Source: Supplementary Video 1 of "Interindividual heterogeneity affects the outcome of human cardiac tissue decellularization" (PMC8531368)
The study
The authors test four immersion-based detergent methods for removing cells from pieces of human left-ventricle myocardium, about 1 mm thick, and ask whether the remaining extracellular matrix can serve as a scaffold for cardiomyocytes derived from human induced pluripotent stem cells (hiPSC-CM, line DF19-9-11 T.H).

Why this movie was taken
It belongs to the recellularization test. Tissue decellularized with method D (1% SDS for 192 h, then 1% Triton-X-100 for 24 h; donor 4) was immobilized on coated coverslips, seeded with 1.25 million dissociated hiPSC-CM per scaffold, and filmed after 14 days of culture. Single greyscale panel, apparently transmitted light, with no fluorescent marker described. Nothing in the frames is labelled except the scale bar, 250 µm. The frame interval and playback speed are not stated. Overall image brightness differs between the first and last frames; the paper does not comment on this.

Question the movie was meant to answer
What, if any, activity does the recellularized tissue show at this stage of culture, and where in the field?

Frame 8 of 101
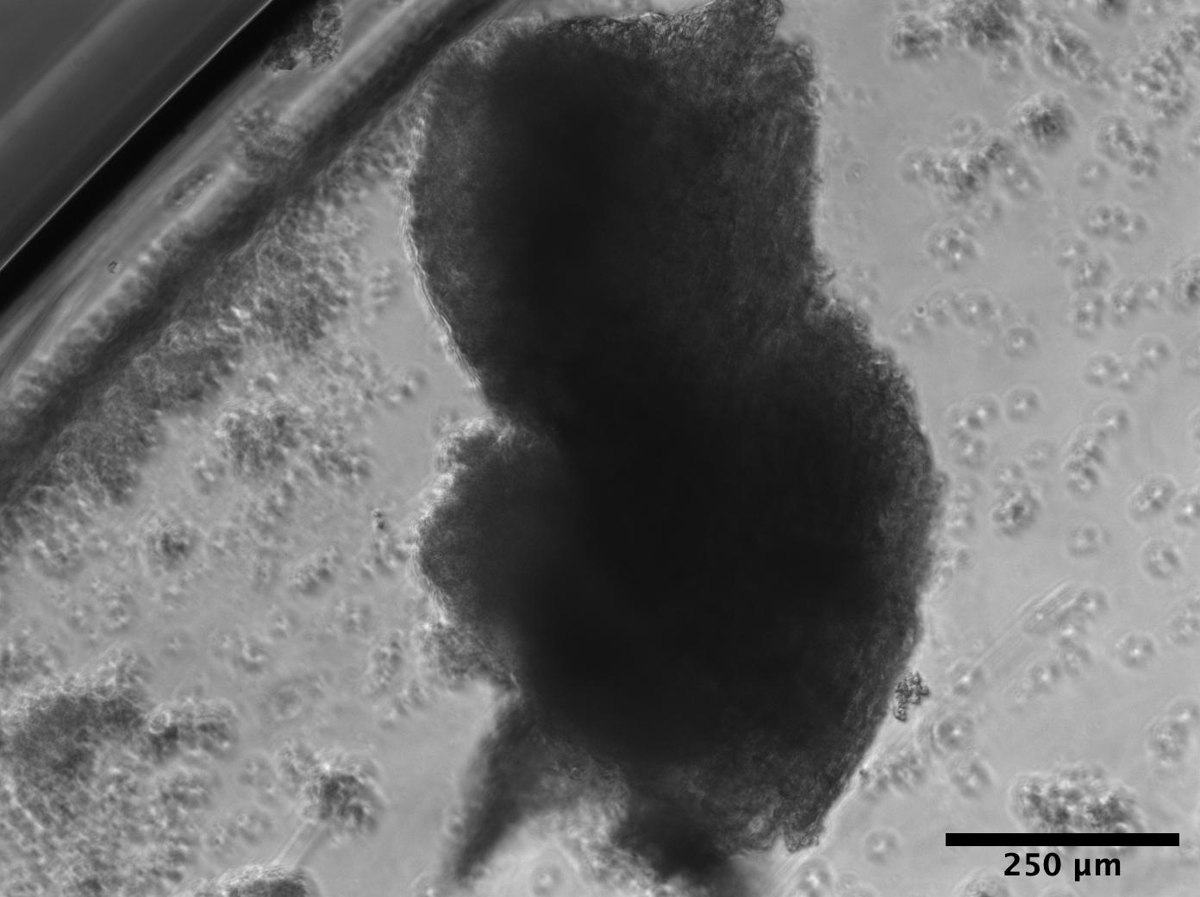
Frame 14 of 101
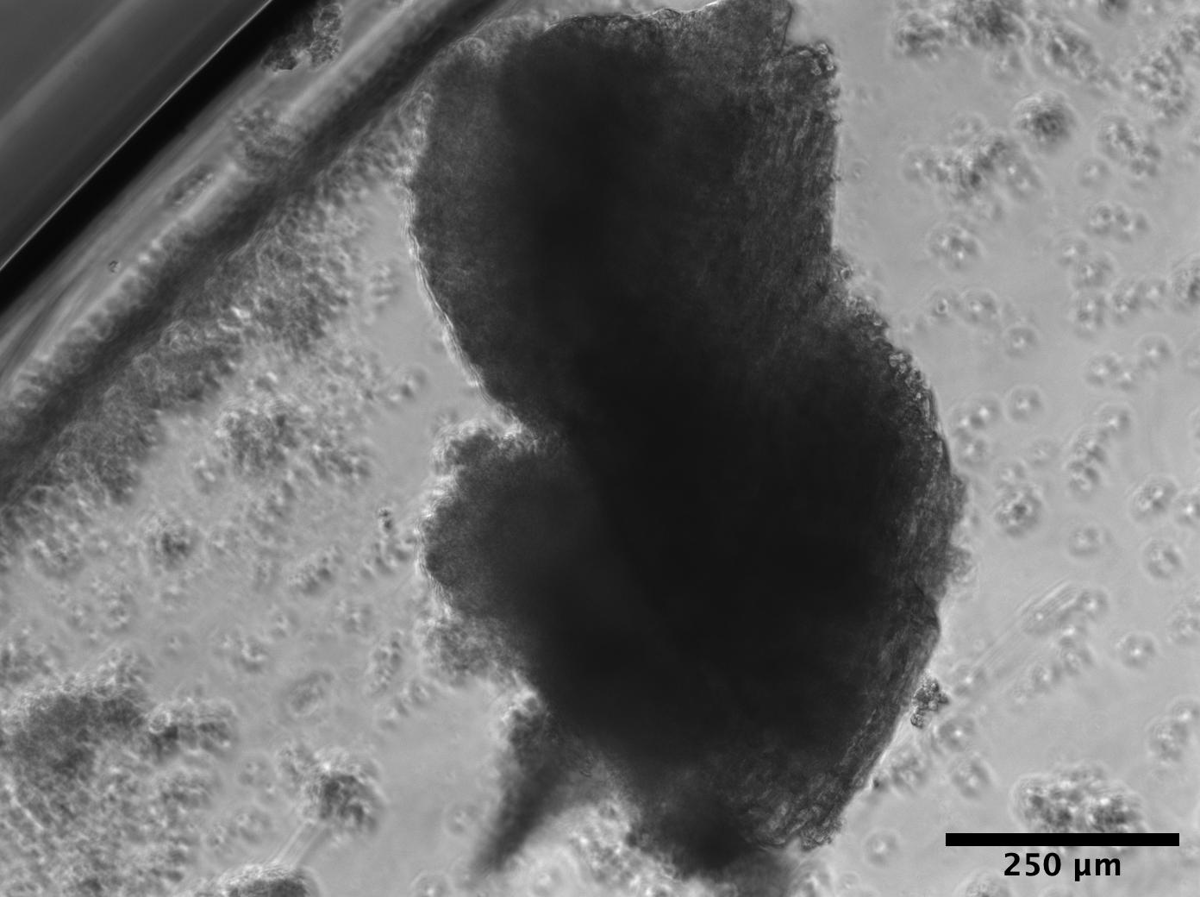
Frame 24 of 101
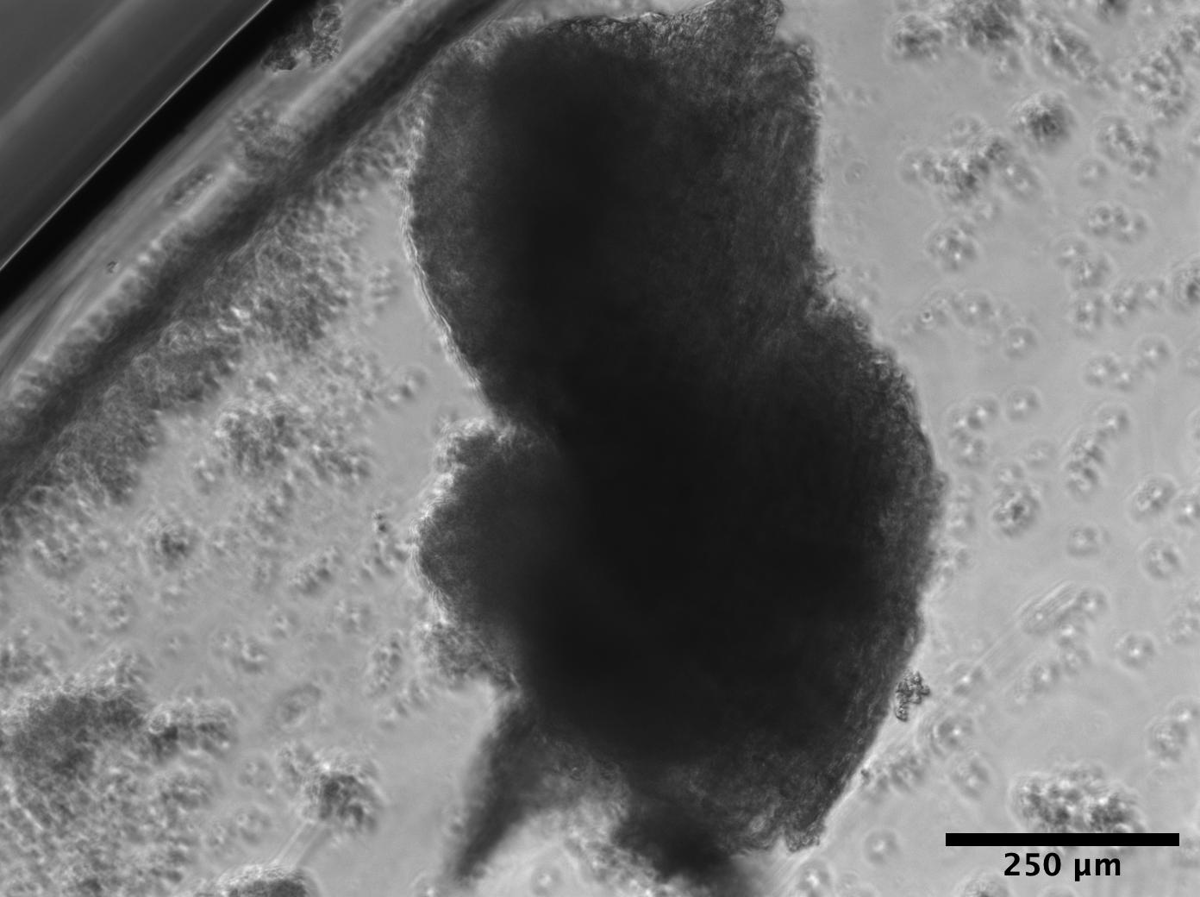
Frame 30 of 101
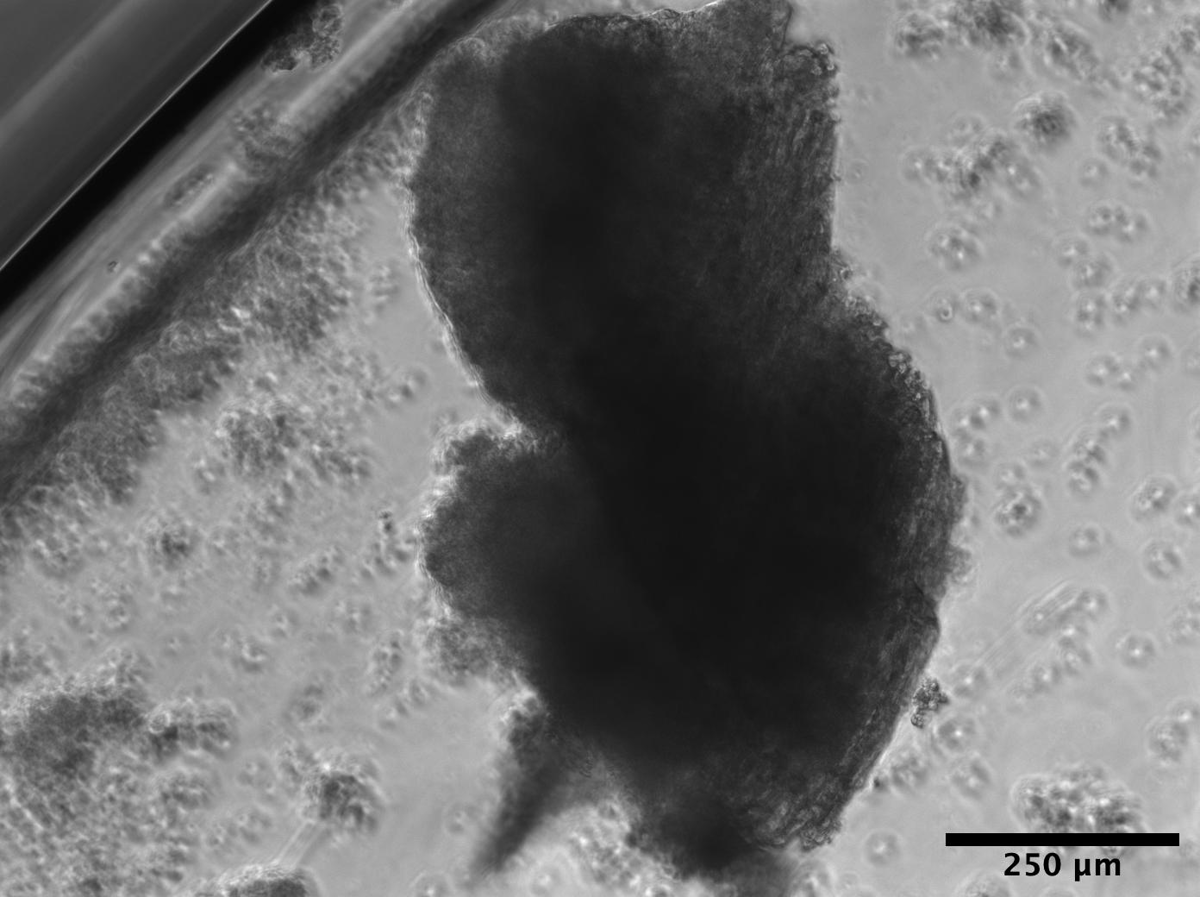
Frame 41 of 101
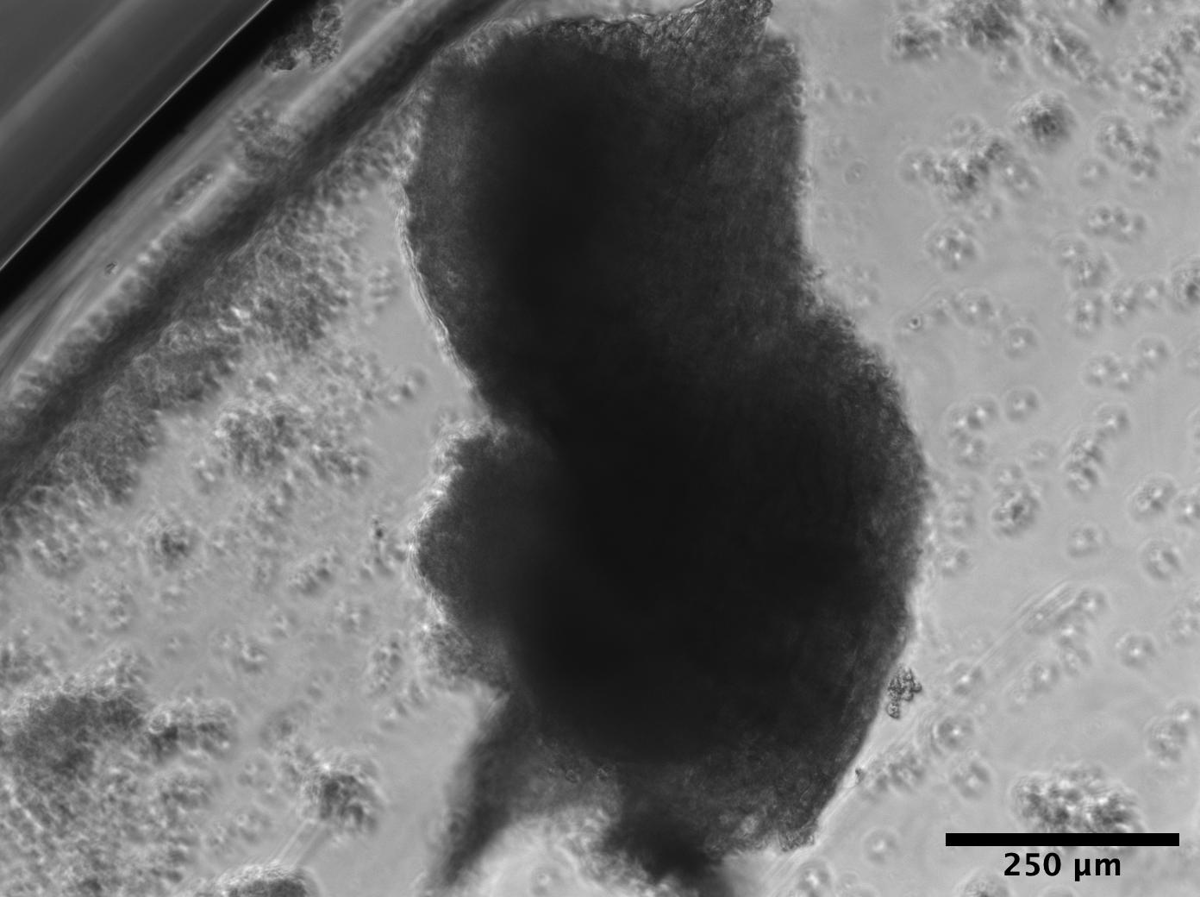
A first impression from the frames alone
Both sides move the same way, so much of the stroke is tilt or swing rather than shortening. The flank travels about 45-60 µm and the stalk about 75 µm, while the opposite margin moves only about 10-18 µm in the same direction. The flank's strands lose sharpness at peak and outlines along the upper margin sharpen, showing movement through the focal plane. Edge displacement therefore overstates fibre shortening; projected narrowing is only about 7-10% and includes tilt. A small or uneven active region could swing the body like a lever about an anchorage. That anchorage is inferred.

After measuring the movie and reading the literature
Beating heart scaffold also moves through focus
In all six beats of the one movie, both long sides of this recellularized heart piece move the same way while some parts blur and others sharpen, so it moves in three dimensions and its edge movement cannot be read directly as muscle shortening; how much is tilt cannot be decided from this single view.

What cannot be settled comes first. There is one movie of one piece, seen from one side. No focal stack, side view or attachment map exists, so tilt angle and anchorage are untested.

The motion itself is secure. In 6 of 6 beats the right flank moves left by 47-63 µm, and the left margin follows in the same direction by typically 12-14 µm, up to 22 µm on some rows. The outline narrows 7.5-11.4% on the rows measured between 250 and 600. The stalk swings 69-82 µm. The first reader's numbers are close to these.

The tissue also moves through focus. In 6 of 6 beats the upper and middle flank lose over 40% of their fine contrast, the top margin gains 45-51%, and the lower flank edge becomes steeper, although the texture just inside it weakens. The surrounding debris keeps 0.99-1.00 of its sharpness, so the microscope was not refocused. Blur is greatest where motion is slowest, so it is not motion blur. Different places therefore change height differently: tilt, roll or bulging. The direction cannot be told.

Does tilt supply much of the stroke, as the reader proposed? The same-direction argument is weak. The shared part is about 20-30% of the flank stroke; the rest is projected narrowing, and muscle shortening toward a left-hand anchor would also carry both edges leftward. A swing in the image plane is not supported for the main body, which turns less than 1°.

Other evidence is divided. In the mid body, displacement is fairly flat over the core and steep at the margins in 6 of 6 beats, unlike uniform shortening. In the upper body it rises almost steadily, as shortening would give. Visible flank strands change length little: the middle flank shortens by about 0.6-3%, the upper by 0-2%, and the lower lengthens by about 1-2.4%, depending on the strand angle assumed. This falls short of the narrowing, but it is not zero. Thickening of contracting tissue could also move surfaces out of focus; optical density does not separate it from tilt.

I conclude that out-of-plane motion in this piece is close to certain (0.95). That tilt or roll supplies over half the flank stroke is undecided (0.4).

All four figures and the supplement were opened; none measures motion, and the text reports only spontaneous contraction. PMC10643565 already states that 2D measurement of 3D cardiomyocyte clusters is ill-posed. What remains new is one further example, of interest mainly to anyone who would read contraction strength from this movie.

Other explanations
1. In-plane shortening toward a left anchorage. For: small left motion, near-linear upper body, some strand shortening in the middle flank. Against: opposite focus changes 6 of 6, slow mid-body core. Sole cause 0.05; large contributor 0.5.
2. Thickening or bulging of contracting tissue, moving surfaces through focus without tilt. Area falls 6.5-9% and integrated optical density only 2-4%, so mean density rises; foreshortening predicts this too. Not excluded; contributor 0.35.
3. In-plane lever swing. For: the stalk moves most. Against: affine fit gives under 1° in-plane rotation of the main body. 0.05 for the body; passive stalk swing remains possible.
4. Rigid one-axis tilt of the whole piece. Against: one left-margin row (250) jumps, dips and peaks about 2 frames after the flank, mean of 4 beats, but its amplitude is only about 12 µm and the edge threshold may contribute. 0.1.
5. Refocus, stage drift or illumination: background sharpness 0.99-1.00 in 6 of 6 beats, little drift. Excluded.
6. Motion blur: blur peaks at the turning point. Excluded as main cause.

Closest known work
Nearest, opened: PMC10643565, multifocal imaging of beating hiPSC cardiomyocyte clusters. Same: it calls 2D measurement of contraction in 3D clusters 'an ill-posed problem', finds magnitude varying with focal plane and about 20% with orientation, and says cross-plane motion was not measured. Different: scaffold-free clusters in hydrogel. Left as new: only this example, with focus changes, on one recellularized human scaffold.
PMC5618030 (opened by passages): 2D tracking of cardiac organoids; no tilt analysis in the passages returned.
Not opened, abstract openings only: PMC4043838 (through-plane motion and 2D ventricular strain), PMC6224482 (motion tracking in contracting hearts), PMC5004193 (decellularized porcine strips held in clips), PMC5805275 (MUSCLEMOTION).

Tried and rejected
Same-direction motion as proof of tilt: rejected, one-sided shortening predicts it too. In-plane lever for the main body: under 1°. Uniform in-plane strain: fits partly (R2 0.67 fine, 0.43 coarse), so not ruled out for the upper body. My earlier statement that long-axis strain under 1% means strands hardly shorten was too simple: a local test along the strands found shortening in the middle flank, up to 1.9% shortening in the upper flank and up to 2.4% lengthening in the lower flank. Flank contour shortens 1.2-1.3% in 5 beats but is not a material line. Refocus, drift, fade-in and motion blur: rejected. Optical density: not decisive. Coarse tracking near the dark fold hints at layers moving separately; not used, as fine texture is missing. Tilt angle: not estimated.

